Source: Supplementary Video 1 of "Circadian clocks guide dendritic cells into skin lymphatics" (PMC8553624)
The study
The authors collect mouse ear skin at different times of day and ask whether the migration of dendritic cells into skin lymphatic vessels depends on the hour, and what role the skin and the cells each play.

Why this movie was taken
It is one of two live recordings of the same assay, on ears collected at ZT7 (7 h after lights on, day; this movie) or ZT19 (night). Ears were split into halves and stained for laminin, a basement membrane protein (red). Labelled, LPS-activated mouse bone-marrow-derived dendritic cells (green) were added for 10 min, unbound cells were washed off, and the explant was imaged at 37 °C by confocal microscopy. Single panel; 3D stacks 30–40 µm deep. The printed clock (h:min:s) runs from 00:00:00 to 01:09:00 over 70 frames, about 1 min per frame; the methods instead state one stack every 100 s for 45–60 min. Scale bar 100 µm.

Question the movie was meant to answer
How do dendritic cells added to a ZT7 ear move in the skin over about an hour, in speed, direction and position relative to the laminin-stained structures?

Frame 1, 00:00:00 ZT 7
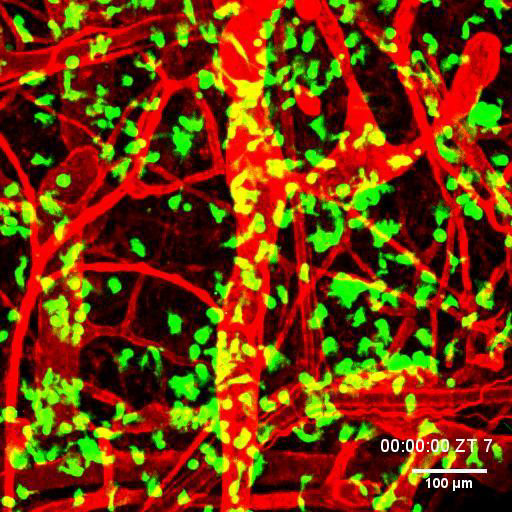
This is the exposed dermis of a split mouse ear, where laminin outlines the basement membranes of blood vessels, lymphatics and probably nerves. Laminin alone does not tell these apart. The broad, irregular trunk through the middle of the field, with its wide side branch and a blunt-ended tube beyond it, could be a collecting lymphatic or a vein; the fainter wide tubes, one with a rounded end, better fit lymphatic capillaries, and the narrow branching tubes are more likely blood vessels. In other work on ear explants, LPS-matured dendritic cells carry the receptor CCR7 and crawl by amoeboid movement along CCL21 that lymphatic endothelium deposits up to about 50 µm into the tissue (PMC12839967). They then squeeze through gaps in the discontinuous lymphatic basement membrane (PMC3856852), the route by which antigen reaches lymph nodes. The experiment asks how readily a daytime ear supports this journey.

At the start, dendritic cells already lie throughout the dermis after their brief loading. Many are compact or round, some are elongated or ragged-edged, and others sit in clumps. They are about one and a half times denser than average over the trunk, and just as crowded over the fainter wide tubes, while the others lie in the spaces between vessels. Early guidance or preferential adhesion could explain this crowding. Because the image appears to flatten a 30–40 µm stack, overlap does not show whether cells are above, within or beneath a vessel, and one frame gives no speed or direction.

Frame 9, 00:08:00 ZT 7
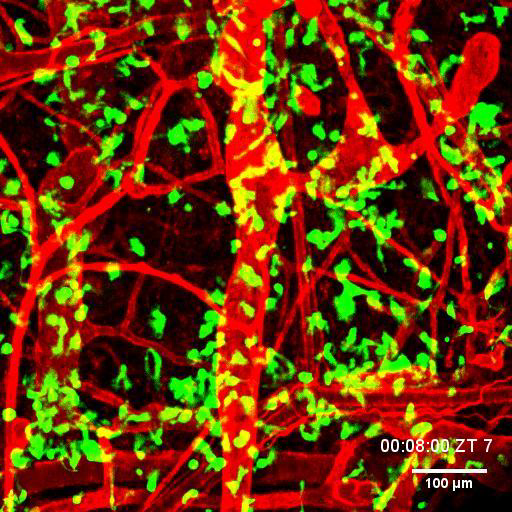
The dendritic cells are now actively crawling and remodelling their shape, while the laminin scaffold stays in place, so their displacements are not tissue drift. Many rounded cells have become bent or elongated, and the large star-shaped aggregate to one side of the trunk has narrowed and stretched. This fits actin-driven amoeboid motility resuming after loading and washing, although cells shifting within aggregates could also reshape them. The typical tracked cell gains about 6 µm in these eight minutes and about one in seven gains more than 15 µm.

Movement is uneven, but it has a slight bias. One interstitial cell travels about 20 µm away from the trunk, roughly 2–3 µm/min, while others hardly move, perhaps because of local adhesion. Cells near the fainter wide tubes advance on average toward them, whereas those near the trunk show no net approach, as expected if the tubes are lymphatics that present a short-range cue. The narrow faint tube running past the bright blunt-ended tube fills most clearly: cells roughly double their cover of it, and a dense aggregate beside it extends a column of cells toward it. More cells also overlap the wide side branch. Along parts of the main trunk, dense clusters thin into separate or streak-like cells, which may be spreading, leaving or moving deeper; the flattened stack cannot establish entry.

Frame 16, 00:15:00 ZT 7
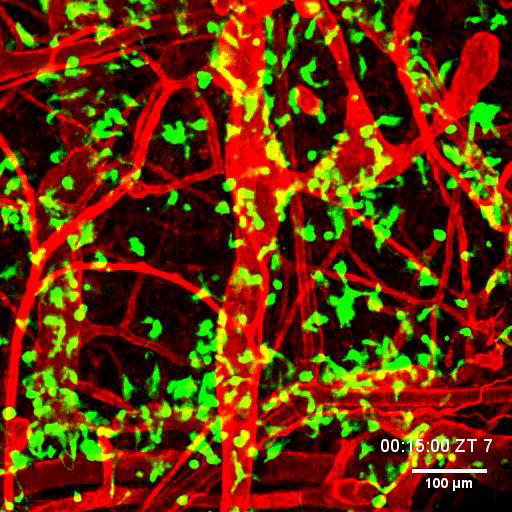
The dendritic cells are still crawling, mainly over short distances, and they redistribute between vessel types as well as along their walls. On the upper trunk, bands of cells that lay across the wall shrink and leave barer laminin, while cells persist at its margins. On the wide side branch they now lie mostly around the rim. Cells may be sliding off the surface, following guidance or adhesive cues at the edge, or moving deeper; the flattened stack cannot separate these.

Individual directions remain mixed. One cell beside the lower trunk moves outward about 15 µm along a thin vessel, near 2 µm/min, while a lone interstitial cell stays put and the star-shaped aggregate only reshapes, probably held by adhesion. On average, though, cells within about 50 µm of the fainter tubes still drift toward them, by only about 0.3 µm/min, and the narrow faint tube past the blunt-ended tube becomes packed, still joined by a strand of cells to the aggregate beside it. This resembles recruitment to a lymphatic capillary through a short-range cue, although adhesion at the tube would also collect cells.

The fainter tubes therefore fit lymphatic capillaries better than the trunk does. The trunk's strong laminin and waisted segments could belong to a vein or to a collecting lymphatic.

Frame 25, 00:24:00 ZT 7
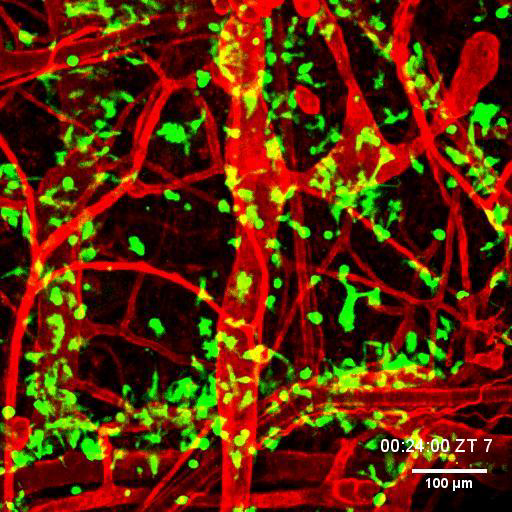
The dendritic cells keep remodelling faster than they travel: the typical cell now gains about 4 µm in nine minutes, and few gain more than 15 µm, so the daytime skin shows local crawling and tethering rather than mass migration. Beside the wide side branch, one rim cell draws out into a bulbous body with a thin tail, probably because its front pulls while its rear stays attached. Squeezing through a narrow gap could look similar, but the flattened stack cannot show that. Just beneath this branch, cells spread into a fuzzy, many-armed group instead of moving inside its outline.

The star-shaped aggregate slims to a stalk with two arms ending at or near thin vessels. Its position barely changes, supporting adhesion under contractile tension. Several isolated interstitial cells stay put, and two irregular ones round up, suggesting lost polarity. In contrast, one cell appears to move about 20 µm toward the crowded lower vessel, at 2–3 µm/min. Around the rounded end of the fainter wide tube, cells gather and stretch along its margin, and the other aggregate stays connected by its strand to the narrow faint tube. This continued gathering supports local lymphatic recruitment but is not proof of entry.

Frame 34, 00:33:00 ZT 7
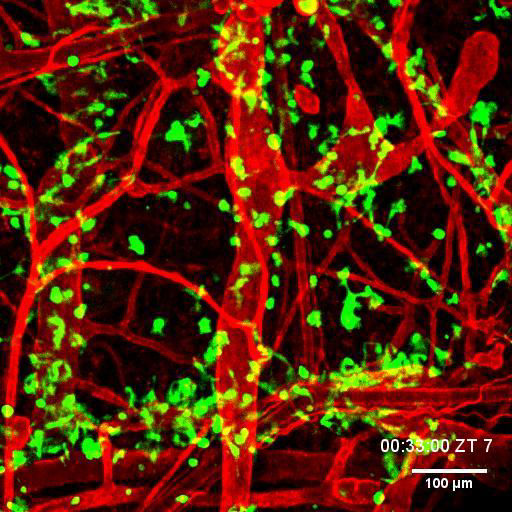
The dendritic cells remain motile but shift mostly within reach of vessels, and they now concentrate further on the fainter tubes while thinning elsewhere. Within the rounded upper part of the fainter wide tube, more cells lie elongated along its axis, as if crawling along a probable lymphatic, though inside and outside cannot be separated. Lower down, cells form ring-like groups and a curved cell stays put, suggesting retention. The faint transverse tube that meets the trunk near its lower end also becomes more heavily covered, and the aggregate beside the narrow faint tube shrinks at its body while slender cells still bridge the gap to the tube, so its cells may be moving across.

At the rim of the wide side branch, cells over the middle give way to lobed bodies along the margin, and at the notch beside them a branched interstitial cell shifts 10–15 µm and now touches this row. The tailed rim cell keeps its tail for all nine minutes with little net advance, favouring tethering over rapid passage through a gap; its body is now lobed, so it may be several cells in a chain. Below the branch, the fuzzy group thins into strands. The lower trunk loses surface cells while its margin stays occupied. Isolated interstitial cells remain fixed, so any guidance cue is probably short-range or these cells are firmly attached or unresponsive.

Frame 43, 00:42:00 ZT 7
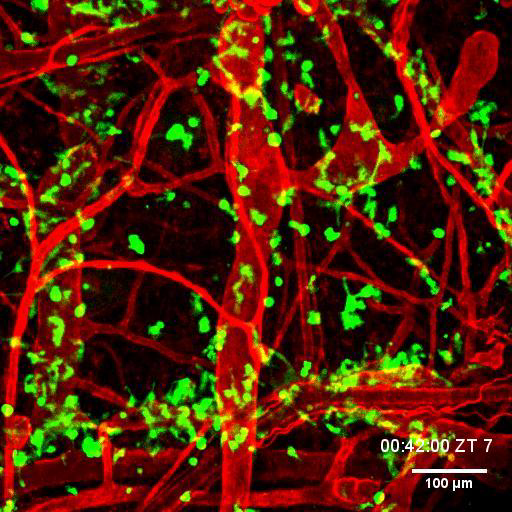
The dendritic cells are slowing as a population, yet single cells still make fast runs, and two of these lead away from the wide side branch. The branched cell that had just touched its rim lets go, moves about 25 µm back into the notch within five or six minutes, then stalls as a slim crescent. From the lower rim, what looks like one cell drops about 30 µm in roughly two minutes and settles beside a small round interstitial cell. Contact with this vessel is therefore reversible, and cells probably alternate quick bursts with long arrests: the typical cell gains only about 3 µm in these nine minutes.

Other cells stay at the rim. The tailed cell keeps its thin process, and a neighbour spreads inward over the vessel, on its surface or deeper. The star-shaped aggregate thickens its arms without relocating, whereas the aggregate beside the narrow faint tube loosens into separate lobes, still linked to the tube by two thin strands, and loses much of its bulk; cells may be leaving through the strands, though dimming would add to this. In the fainter wide tube, the curved cell persists, while signal higher up fades, possibly from cells leaving or going deeper; entry remains unproven.

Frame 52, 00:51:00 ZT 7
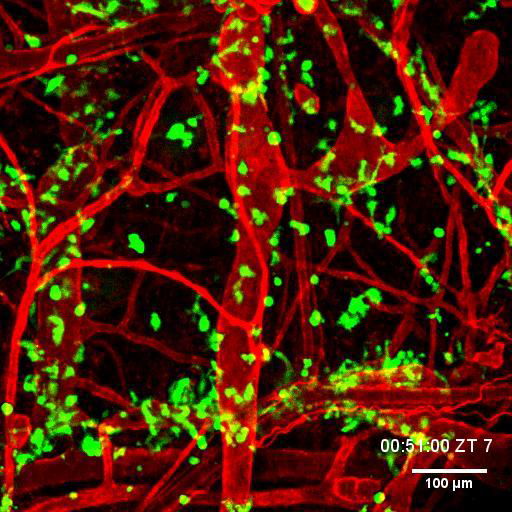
The dendritic cells are now shortening and separating more than they migrate, with the typical cell gaining less than 3 µm in nine minutes. The drawn-out network at the rim of the wide side branch resolves partly into short, discrete bodies, but the tailed cell keeps its thin process down to the rim, so this tether has outlasted most of its neighbours' extensions. In the lower fainter tube, the ring-like groups also break into separate compact cells, while the curved cell above them stays put. Cells are probably retracting protrusions and loosening from one another; waning polarity or stress in the explant could look similar.

Some crawling continues. Over the lower trunk, one elongated cell draws itself in and advances about 20 µm within several minutes to the trunk margin, then stops there, so the margin is probably a sticky site. The star-shaped aggregate withdraws its arms into a compact, oblique mass without relocating, as if contractility now outweighs arm attachment. The other aggregate, beside the narrow faint tube, has become a loose group of dim small bodies with only hair-thin links to the tube. Cells stay concentrated over the fainter tubes, but no new wave moves toward any vessel.

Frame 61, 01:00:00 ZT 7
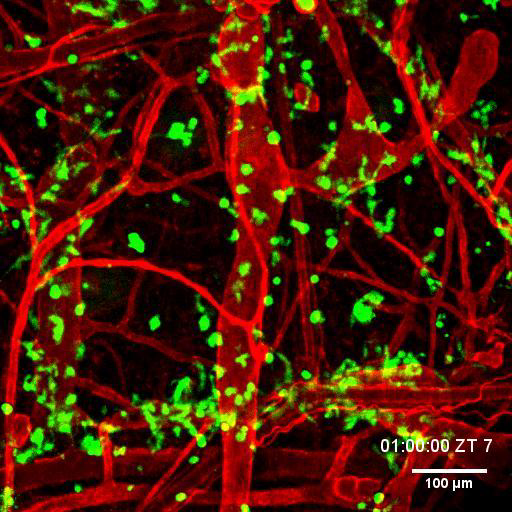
Most dendritic cells are now tethered and only a few make short bursts in mixed directions: about four in five tracked cells gain less than 5 µm in nine minutes, and the median is near 2 µm. Motility is therefore waning across the explant, though it is not lost. Firm adhesion, saturated or flattened guidance and stress from imaging or explant culture could all contribute.

Beside the wide side branch, one cell leaves a thin vessel and meets its neighbour within about three minutes, roughly 30 µm away. They form a ragged body, then separate into compact cells, one about 25 µm further into the interstitium; which cell moved on is unclear. On the branch's opposite margin, cells briefly bridge before one rounds up just outside. Beside the upper faint tube, what is probably one ragged cell shifts 45–50 µm outward, mostly early in the interval.

The star-shaped aggregate rounds up as its lower end retracts, so that end is not a fixed anchor; cohesion among its cells may hold it in place. An elongated interstitial body becomes two round ones, probably neighbours separating. Cells persist in the faint tubes, which keep their excess of cells over the rest of the dermis. After an hour, vessel contact remains common but reversible at the side branch, and entry is unresolved.

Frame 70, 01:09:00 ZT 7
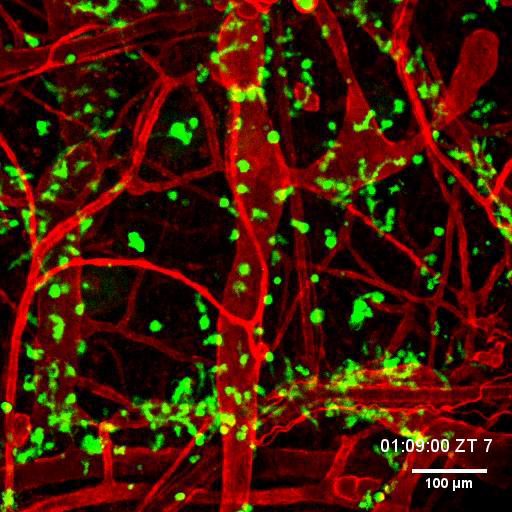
The dendritic cells end the recording still contractile but mostly tethered. Nine in ten tracked cells gain less than 5 µm in the last nine minutes; they keep rebuilding protrusions without gaining ground. Over the wide side branch, compact bodies draw out into slanting and chain-like forms, and the cell that had rounded up just outside its margin becomes somewhat ragged again, so rounding was a pause rather than lasting arrest. Near the lower trunk, a curved cell straightens and a round neighbour elongates, each staying within about 10 µm of its starting place. The star-shaped aggregate pushes its lower end out again while its centre holds, which fits cycles of protrusion and retraction in a cohesive group.

The clearest displacement is probably one cell below the lower faint tube, about 30 µm over eight to nine minutes, near 3–4 µm/min, so the ability to crawl has not gone.

Across the hour, this daytime ear shows an early phase of faster crawling with a weak net drift to the fainter, probably lymphatic tubes, then progressive arrest. Cells end about two and a half times denser over those tubes than over the field as a whole, while the spaces between vessels are thinned. Entry remains unresolved, and whether the hour limits migration needs comparison with night ears.

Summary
LPS-matured dendritic cells, placed on exposed ear dermis, crawl by changing shape. In other work, lymphatic CCL21 guides them over the last 50 µm or so (PMC12839967) and they pass through gaps in a thin basement membrane (PMC3856852). At 00:00 they lie throughout the dermis and crowd both the bright trunk and the fainter wide tubes. During the first 15 minutes crawling is fastest, and cells near the faint tubes drift toward them. By 00:33 the upper trunk has lost most of its cell cover, the lower trunk about half, and the middle of the side branch is bare with its rim occupied. Between 00:33 and 00:42 some cells leave the side branch in short bursts, so contact there is reversible. Movement declines steadily, and by 01:09 nine in ten tracked cells barely move. Cell cover falls by about 60%, but counted bodies by only about a fifth, so much of the loss is cells rounding, shrinking or dimming (laminin also fades by about half); detachment or movement deeper may add. The system behaves as weak, short-range recruitment to probable lymphatic capillaries, followed by long adhesion.

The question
The movie answers most of it. Speed: automated tracking gives a median net gain of 6 µm in the first eight minutes, 3–4 µm per nine minutes around 00:24–00:42 and about 1 µm in the last nine; followed movers make 2–4 µm/min, with bursts near 10–15 µm/min. If stacks were 100 s apart, speeds fall by about 40%. Direction: individual paths are mixed, but within 50 µm of the faint tubes there is a net approach of about 0.3 µm/min until 00:15, beyond that found for randomly shifted outlines, and weaker later; the trunk shows none. Position: density over the faint tubes, relative to the field, rises from 1.6 to 2.5 times, over the trunk it falls from 1.6 to 1.4, and the spaces between vessels thin out. Tube outlines were drawn by hand on laminin, crowded cells are imperfectly tracked, flattened stacks cannot show entry, and no lymphatic-specific marker is present. In the single ZT19 companion movie, the same tracking finds slower crawling, not faster, so one pair of movies does not reveal a day–night effect in speed; replicate ears and entry counts are needed.

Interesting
1. An aggregate beside the narrow faint tube sends out a column of cells, stays joined to the tube by strands and empties (00:06–01:00), while the tube stays packed and the neighbouring bright, blunt-ended tube is almost free of cells. Thin basement membrane may mark CCL21-rich lymphatic capillary. The contrast is clear; transfer of cells along the strands is likely, but dimming contributes. LYVE-1 and CCL21 staining with depth-resolved tracking, with and without CCR7, would test this.

2. A band of cells persists across the upper trunk, at the narrow waist below a bulbous segment, as neighbouring trunk surface empties; laminin forms a bright rim there. It may be a valve or junction that traps cells, in a vein or collecting lymphatic. Persistence is fairly sure, the valve a guess. PROX1 and integrin-α9 staining with optical sections would test it.

3. The star-shaped aggregate, away from any faint tube, repeatedly extends and withdraws arms while its centre holds (00:15–01:09). Cell–cell cohesion, or distance from a cue that the other aggregate can reach, may explain why it does not disperse. I am confident of the behaviour, less of its cause; mixed-colour cells and integrin or myosin inhibition would test it.

